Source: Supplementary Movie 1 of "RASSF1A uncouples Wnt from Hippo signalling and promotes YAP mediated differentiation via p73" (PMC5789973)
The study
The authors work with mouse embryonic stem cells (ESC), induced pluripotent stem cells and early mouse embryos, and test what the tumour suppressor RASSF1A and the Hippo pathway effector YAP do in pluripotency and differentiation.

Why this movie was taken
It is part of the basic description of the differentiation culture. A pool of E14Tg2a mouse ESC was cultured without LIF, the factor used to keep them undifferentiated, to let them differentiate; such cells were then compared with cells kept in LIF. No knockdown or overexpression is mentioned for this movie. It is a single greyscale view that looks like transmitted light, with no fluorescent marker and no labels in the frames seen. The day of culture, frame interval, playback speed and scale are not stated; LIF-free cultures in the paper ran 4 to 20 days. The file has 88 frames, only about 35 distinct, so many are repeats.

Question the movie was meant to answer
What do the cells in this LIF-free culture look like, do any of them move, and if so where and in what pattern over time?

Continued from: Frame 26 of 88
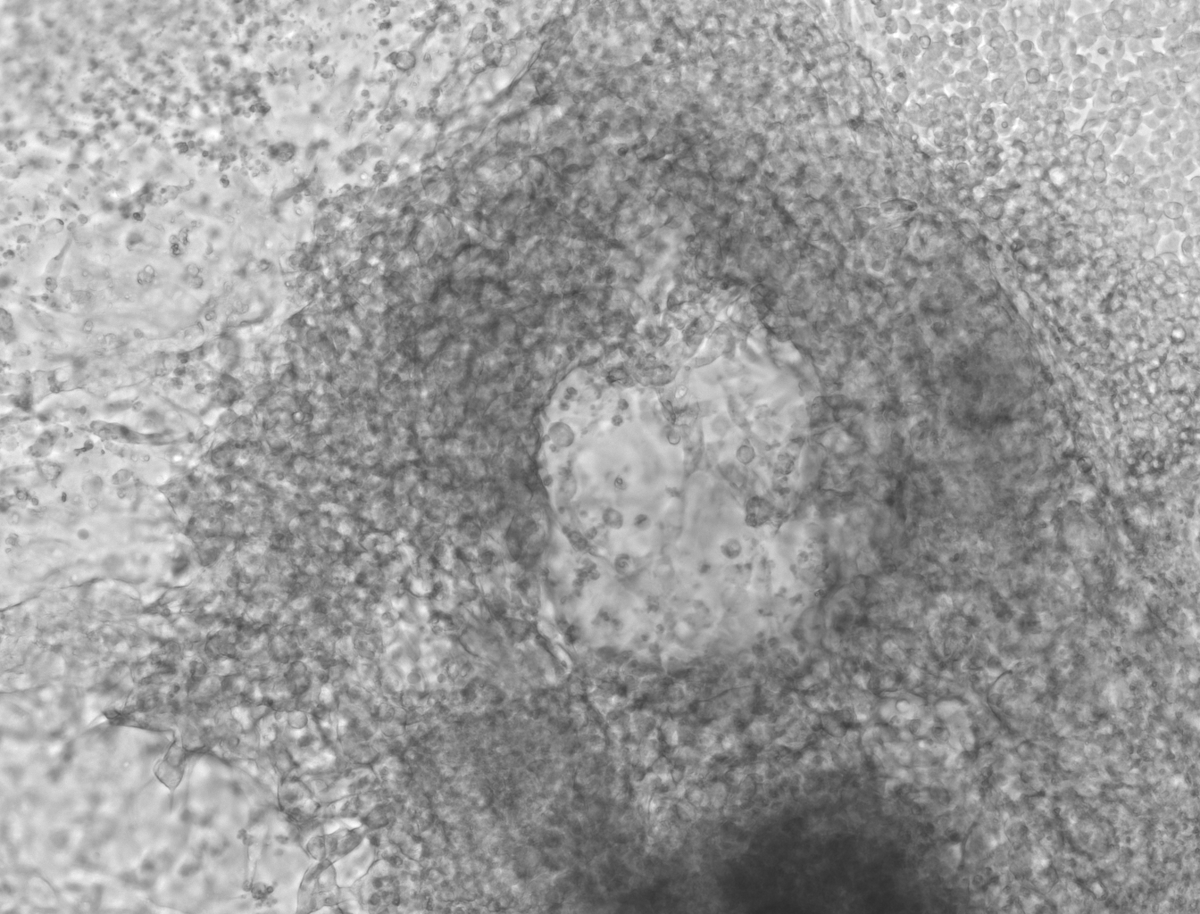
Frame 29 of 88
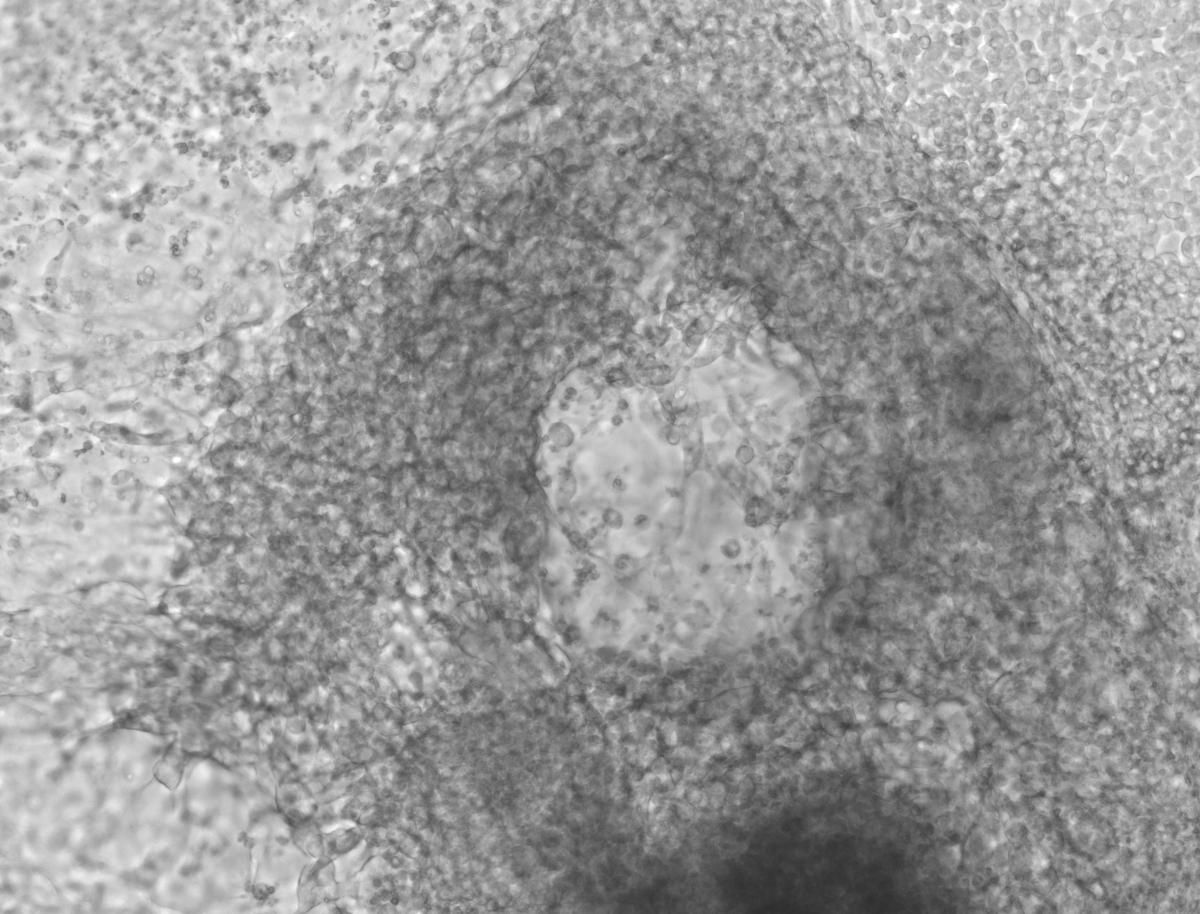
The lower stromal-side flank is contracting again, ending a quiet stretch with one abrupt shortening. Its tissue barely changes through frame 28; in frame 29 the pointed cell is drawn toward the mass, cells behind it smear into streaks, and the bright, thinner patch distorts obliquely as it moves the opposite way. The hanging cell below hardly moves, while the inner wall shifts slightly toward the stromal outgrowth, so the flank again shortens from both edges, by about 4%.

The far flank stays settled, so a pull from across the clearing is an unlikely trigger. After frames 10 and 19, this is the third pull-in seen starting here, nine to ten file frames after the last, and each time this region moves before the rest of the ring. The first movement, just detectable in frame 28, is at the outermost part of this flank and its adjoining sheet, near the edge of the field. A pacemaker-like group of cardiomyocyte-like cells may therefore lie in or near the lower flank. Excitation could equally arrive from beyond the field or from the dense tissue below, which shows almost no movement as the beat begins but whose opacity limits what can be seen. Only a calcium or voltage signal could locate the source.

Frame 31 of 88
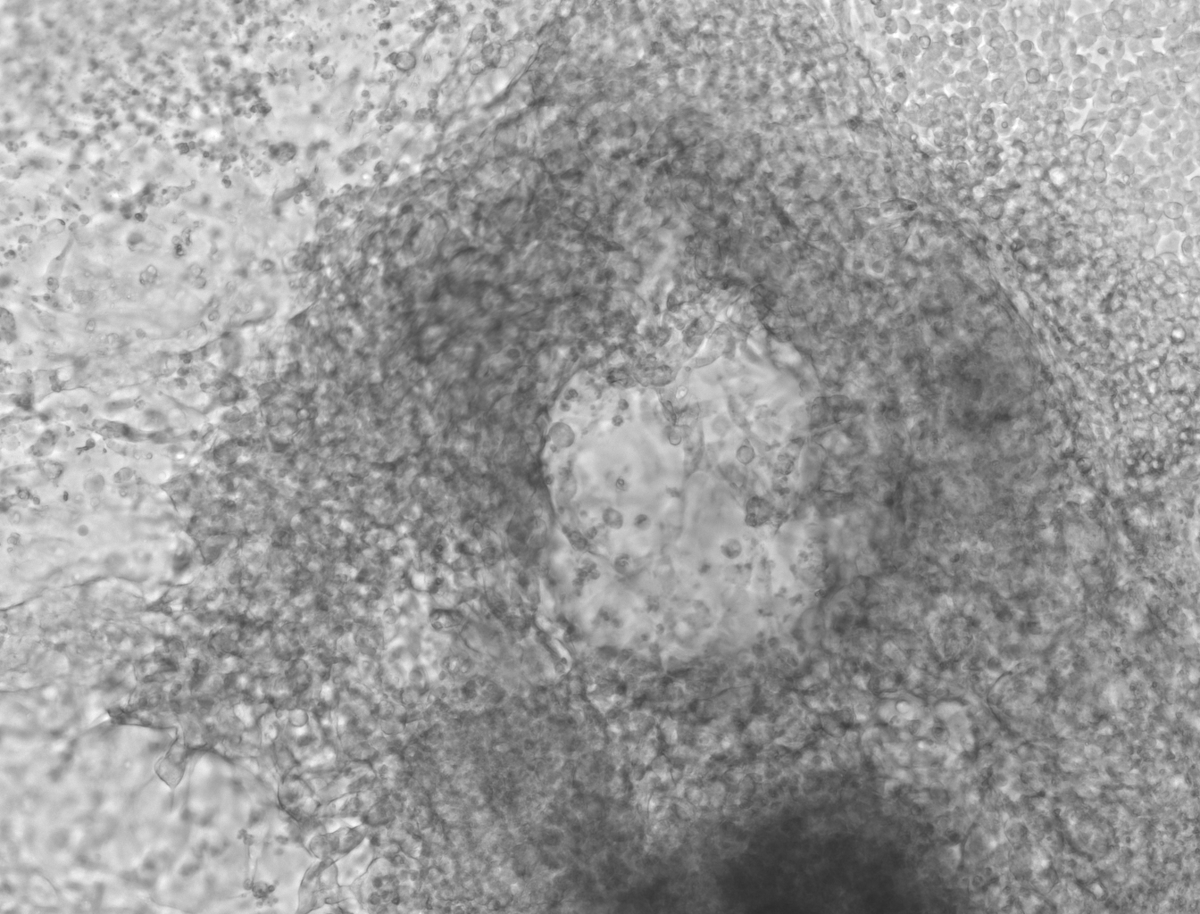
The lower stromal-side flank is letting go of its contraction while the tissue above it shortens, so activity has again moved up this side of the ring. The pulled-in state is sustained through frame 30: the span stays about 4% short, the pointed cell creeps slightly further in, and the upper flank is tugged toward it. By frame 31 the pointed cell has sprung outward and the bright, thinner patch has lost its oblique streaks. In the upper flank, dark streaks appear, the inner wall bulges inward past fixed round bodies, and the arch is drawn over to meet it, shortening the span between them by about 3%. The flank beside the cobblestone-like field stays nearly still and its link to the arch is slightly stretched, so it is not pulling this wall across.

This is the fourth appearance of the handover seen at frames 3, 12 and 21, now ten file frames after the last instead of nine. A beat lasting slightly under ten frames would produce that alternation, so no irregularity need be assumed. The preserved lower-to-upper order fits excitation passing through coupled cardiomyocyte-like cells; elastic recoil below could also help push the upper tissue inward.

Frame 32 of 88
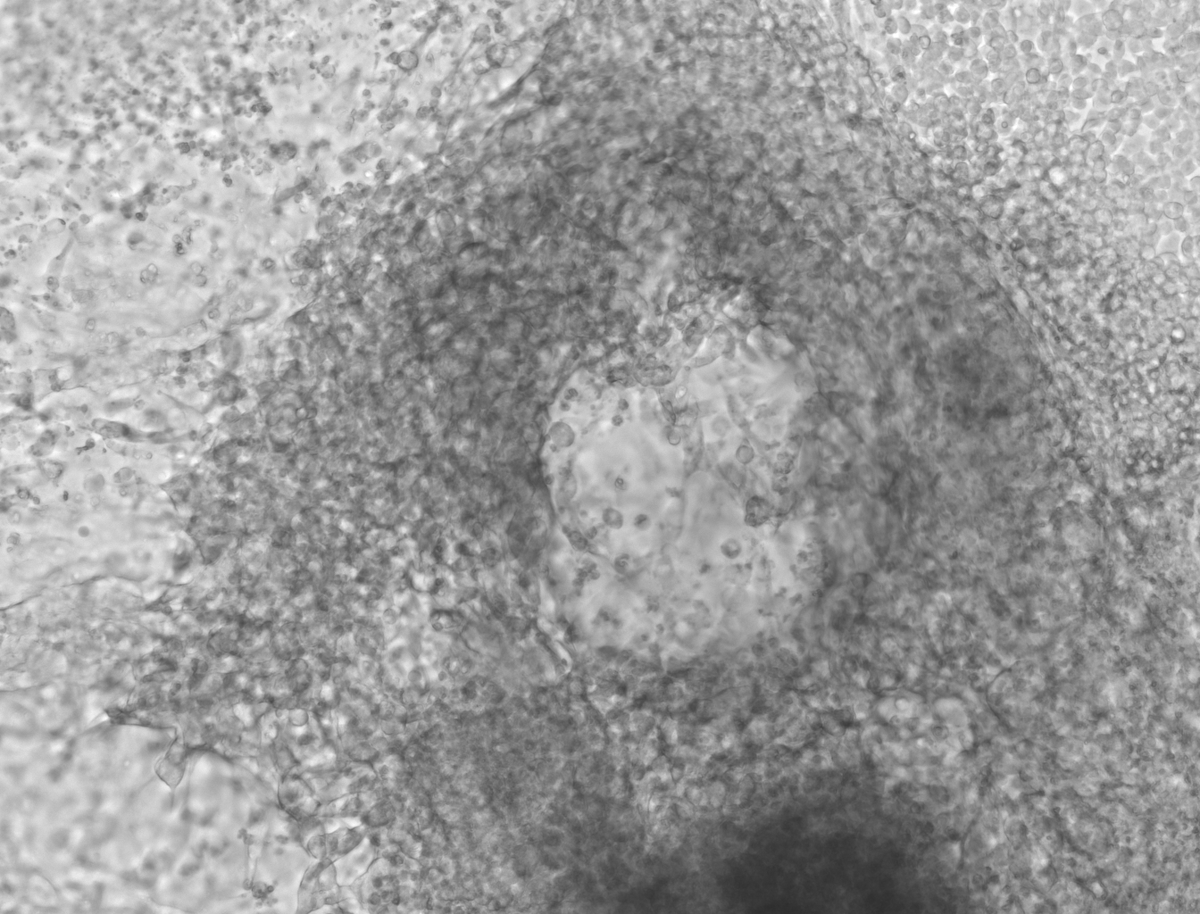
Contraction now grips the upper stromal-side flank and the arch, and the flank beside the cobblestone-like field is being hauled toward them. Streaked cells in the upper stromal-side flank regain distinct outlines, but this tissue is still sliding toward the arch, and the span between them is at its shortest, about 4% below rest. In the far flank the movement is large: the upper inner wall and dense patch travel mainly along the ring toward the arch, the wall by roughly 12 pixels in one frame, while deep tissue smears and the corner folds sharpen. The link from arch to far flank shortens by nearly 5%, and the tissue below it is stretched by 2 to 3%. Round bodies in the clearing stay fixed, and the stromal-side inner wall keeps most of its bulge.

This is the fourth time this order appears, after frames 4, 13 and 22, and shortening across the arch shows a route for excitation between coupled, cardiomyocyte-like cells. Delayed local shortening is well supported at the upper end of the far flank; further down, stretch indicates transmitted pull. The opaque tissue below could still hide a second route.

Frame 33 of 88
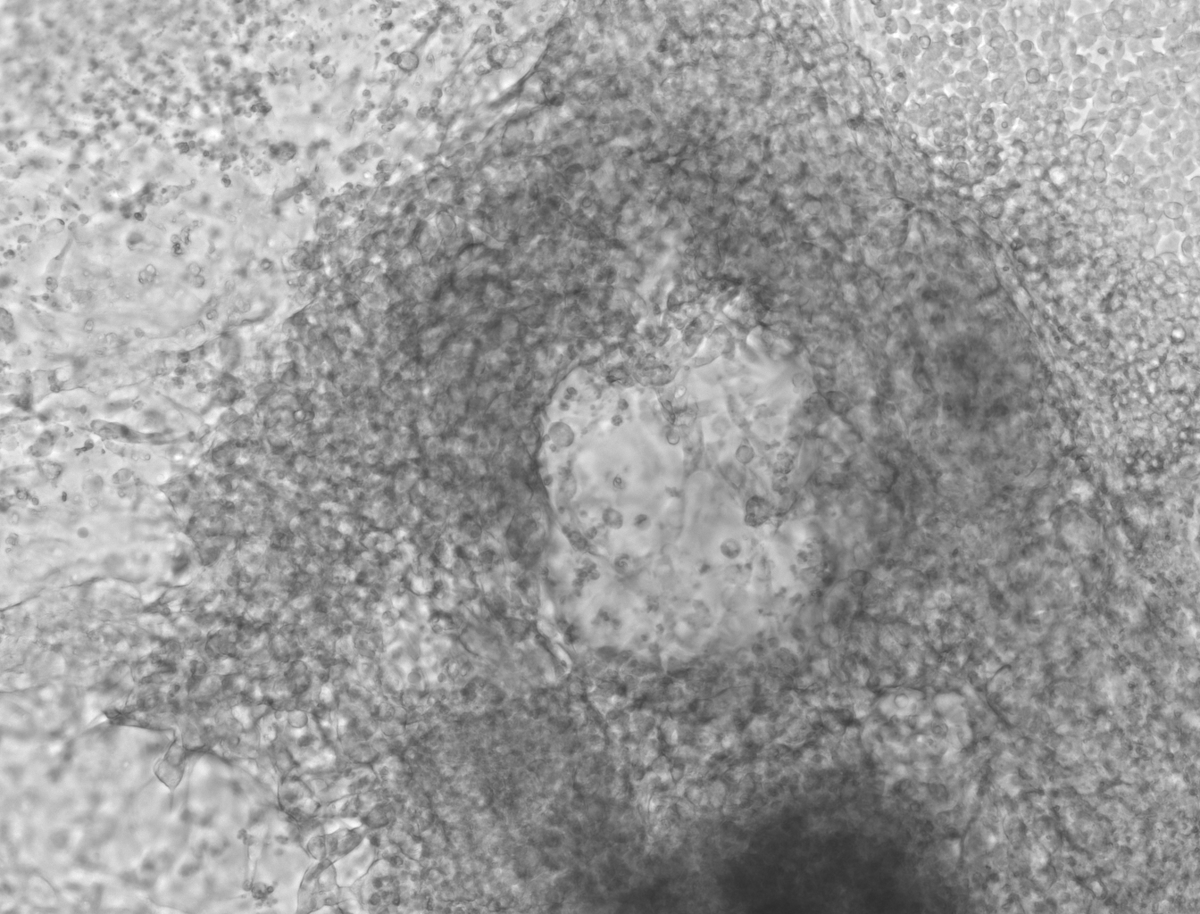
The upper stromal-side flank is letting go while the flank beside the cobblestone-like field reaches its peak. On the stromal side, the inner wall backs slightly away from the same fixed round body, and the upper flank slides back from the arch, regaining most of its lost length. The pointed cell is almost at rest because this margin released two frames earlier.

Across the clearing, the upper inner wall and dense patch are held furthest toward the arch, the link between them staying nearly 5% short, and deep cells that were smeared regain outlines, as if the fast phase is ending. The crease at the outer margin lengthens again. Lower in this flank, large clear cells blur as the tissue near the dark, thick region doubles its movement toward the arch, while the body of the flank remains stretched.

This is the third sight of the handover seen at frames 14 and 23, now ten file frames later. Regional shortening and release in coupled, cardiomyocyte-like cells fits best. Because the late movement low in the far flank comes with lengthening, it is more likely pull spreading down from the shortened arch than activity reaching that region.

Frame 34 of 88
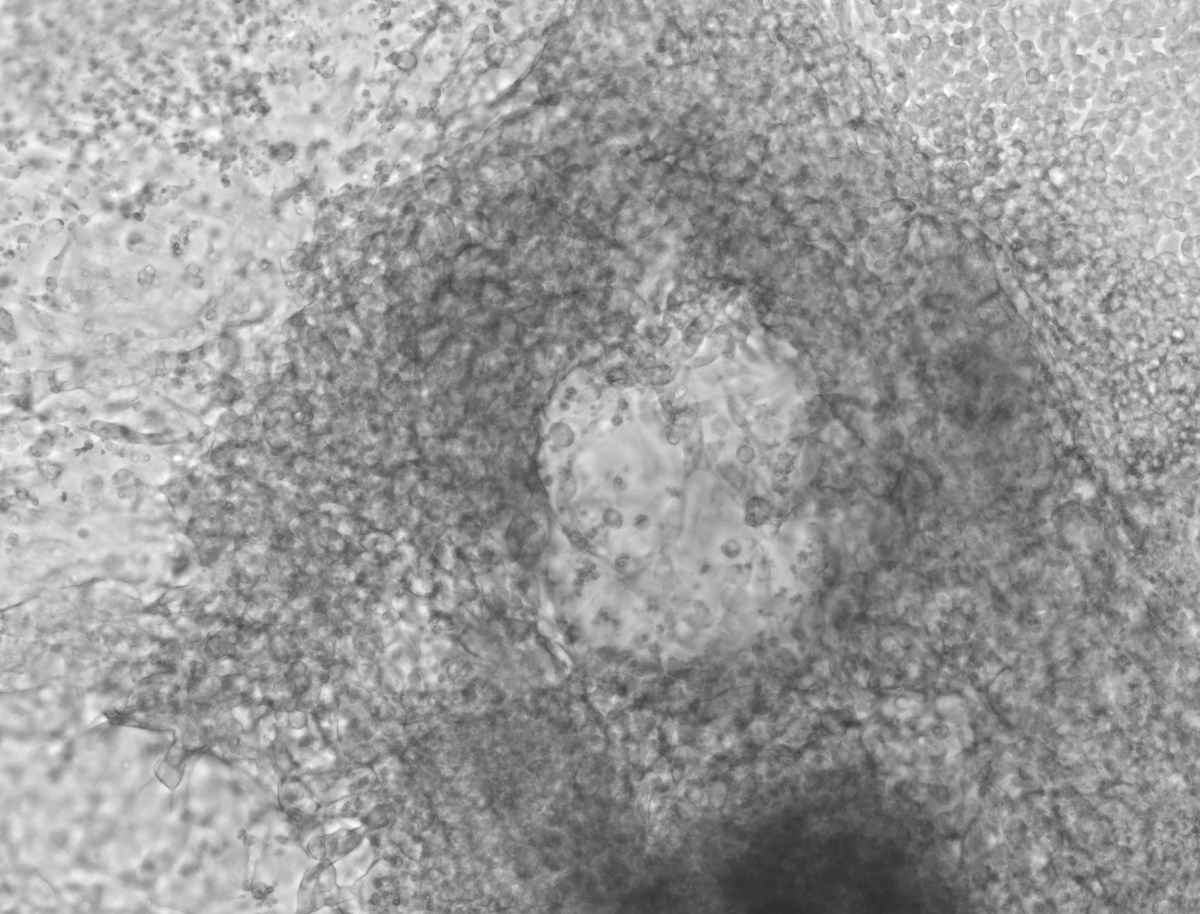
The flank beside the cobblestone-like field is now in its main recoil, led by its upper end. The upper inner wall and dense patch slide back from the arch by more than half of their displacement in this one frame, the link to the arch regains most of its length, and rounded cells re-emerge beneath the upper-corner folds. The lower part of the flank lags, giving back only about a third of its movement. The crease at the outer margin, already present at the peak, is still sharp where elongated cells are aligned. Its return in the same place and phase as at frame 24 supports elastic buckling of compressed tissue against an anchored edge, although late local shortening is not excluded.

Nearer the clearing, the tilted dark fold starts to straighten as this tissue returns. The stromal-side flank and its pointed cell are almost still, arguing against a fresh pull from there. With this stage returning after ten file frames, early release that begins near the arch and runs down the flank appears to be a repeatable part of each probable beat.

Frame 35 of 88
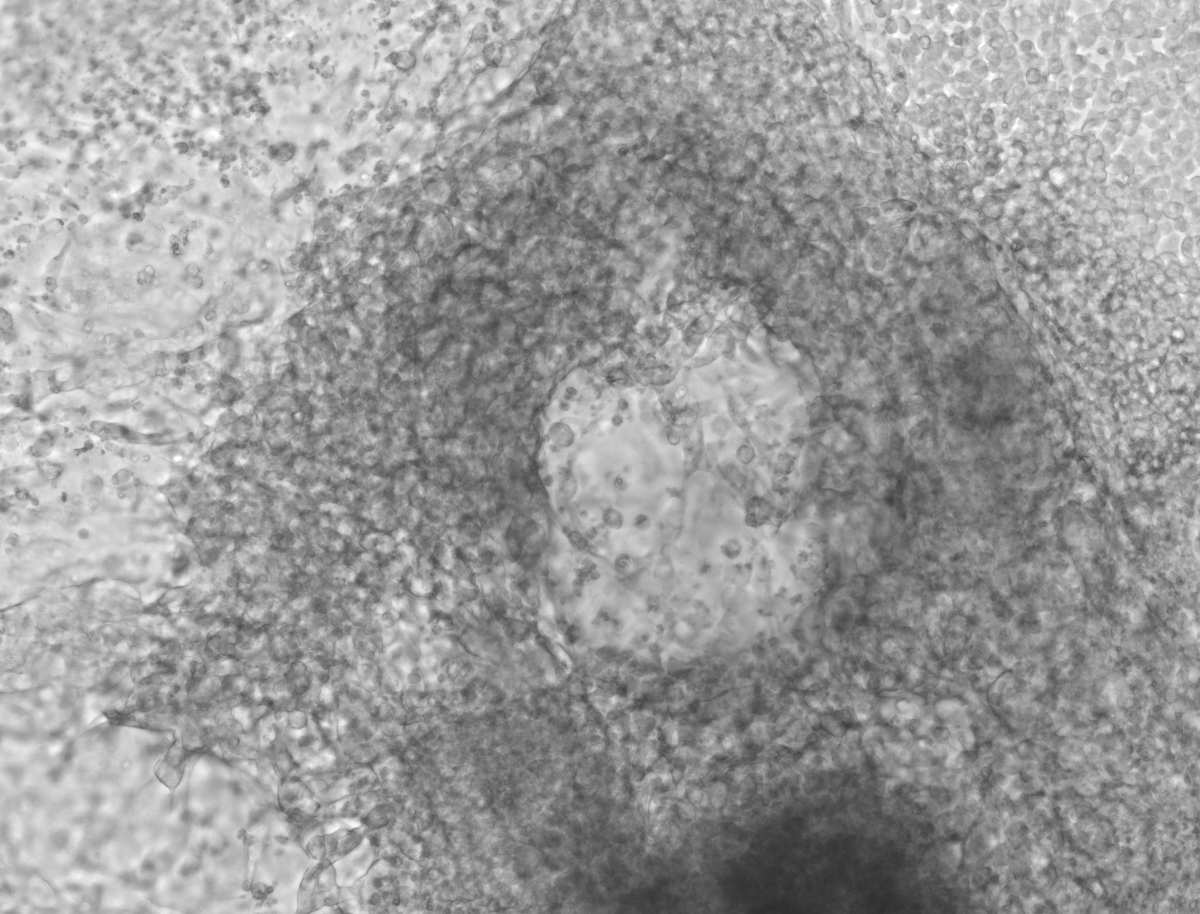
The flank beside the cobblestone-like field is completing its relaxation, and the release has now reached the lower tissue that lagged at frame 34. The lower flank slides back through most of its remaining displacement, while the upper inner wall and dense patch, already largely recovered, make only a small further return and the wall regains a sharp edge. The crease at the outer margin fades and shortens toward its resting mark beside aligned, elongated cells, as expected if the edge buckled elastically.

Nearer the clearing, the dark fold becomes upright and darker, returning to the shape it holds between beats, so it needs no late shortening to explain it. The round bodies in the clearing and the stromal-side flank, including its pointed cell, stay put, so no visible outside pull accompanies this release.

The same late recoil came by frame 25, ten file frames earlier. Its return supports rhythmic contraction and relaxation. In the lower flank, which was lengthened rather than shortened during the beat, passive recoil after a neighbour's pull is the likelier reading; cardiomyocyte-like shortening is better supported toward the arch.

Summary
Without LIF, ESC in this culture have formed a thick, connected tissue ring beside spread, stromal-like outgrowth and a cobblestone-like field. The ring beats: a zone of shortening travels around it, most likely through coupled, cardiomyocyte-like cells. The authors' file description calls them beating cardiac progenitor cells, although nothing in the movie marks their identity. Each beat first shortens the lower stromal-side flank by 4 to 5% (frames 10, 19–20, 29–30; frame 1 shows the same state). That region then releases as the upper stromal-side flank shortens and meets the arch (3, 12–13, 21–22, 31–32). Shortening crosses the arch within about a frame and hauls the opposite flank along the ring toward it (4, 13–14, 22–23, 32–33). That flank recoils from its upper end downward (5–6, 15–16, 24–26, 34–35), and everything rests for two or three frames. The opposite flank's body is stretched by 2 to 3% during the pull, so it is probably dragged. In embryonic mouse cardiomyocytes, spread of activity depends on gap junctions [PMC9866089]. Beats come 9.4 to 9.8 frames apart at first. The notes end at frame 35, but tracking to frame 88 shows nine passages of the wave, later spaced about 10 frames apart. The frames are not copies of one another, so the pauses are real, but seconds cannot be given because the frame interval is unknown.

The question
The culture is heterogeneous: a multilayered ring encloses a thin clearing and is bordered by spread cells and small, rounded cells. Tissue within the ring moves by up to about 15 pixels, while round bodies in the clearing, outer cobblestone-like cells and most isolated stromal-like cells stay nearly fixed. Motion is local, reversible and ordered, passing from lower to upper stromal-side flank, across the arch and then to the opposite flank. It runs mainly along the ring, and the clearing narrows only slightly. The movie therefore answers where and in what pattern clearly, and establishes rhythmic beating. True rate, cell identity and any comparison with LIF remain unresolved, and shortening alone cannot fully separate active from passive tissue.

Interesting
1. Activity consistently starts at the outer part of the lower stromal-side flank, near the edge of the field, and travels around the ring. This could reflect a local pacemaker, a wave entering from outside the field, or one re-entering through the opaque tissue below, which hardly moves at onset. The order is well supported; its origin is uncertain. The visible ring rests fully between beats, so any re-entry would need a hidden path. Calcium or voltage imaging of a wider field, gap-junction block and cutting the ring could separate these, while blebbistatin with a calcium or voltage dye would test whether the wave survives without contraction.

2. A short mark at the far flank's outer margin lengthens into a crease around peak shortening (4–5, 14–15, 23–24, 33–34), then shrinks again. Aligned marginal cells may anchor the tissue, making it buckle under compression near the arch. Four recurrences make the event well supported; its cause is a guess. Laser cutting of the margin and traction-force imaging would test it.

3. The far flank's body lengthens while the tissue beside the arch shortens, and the outer cobblestone-like field does not move. Active, stretched and still tissue therefore lie side by side. YAP responds to compression and tension in other cells [PMC8182050], so its localisation could differ between these zones; that is a guess. Staining for YAP, troponin and connexin 43, with and without contraction, would test it.

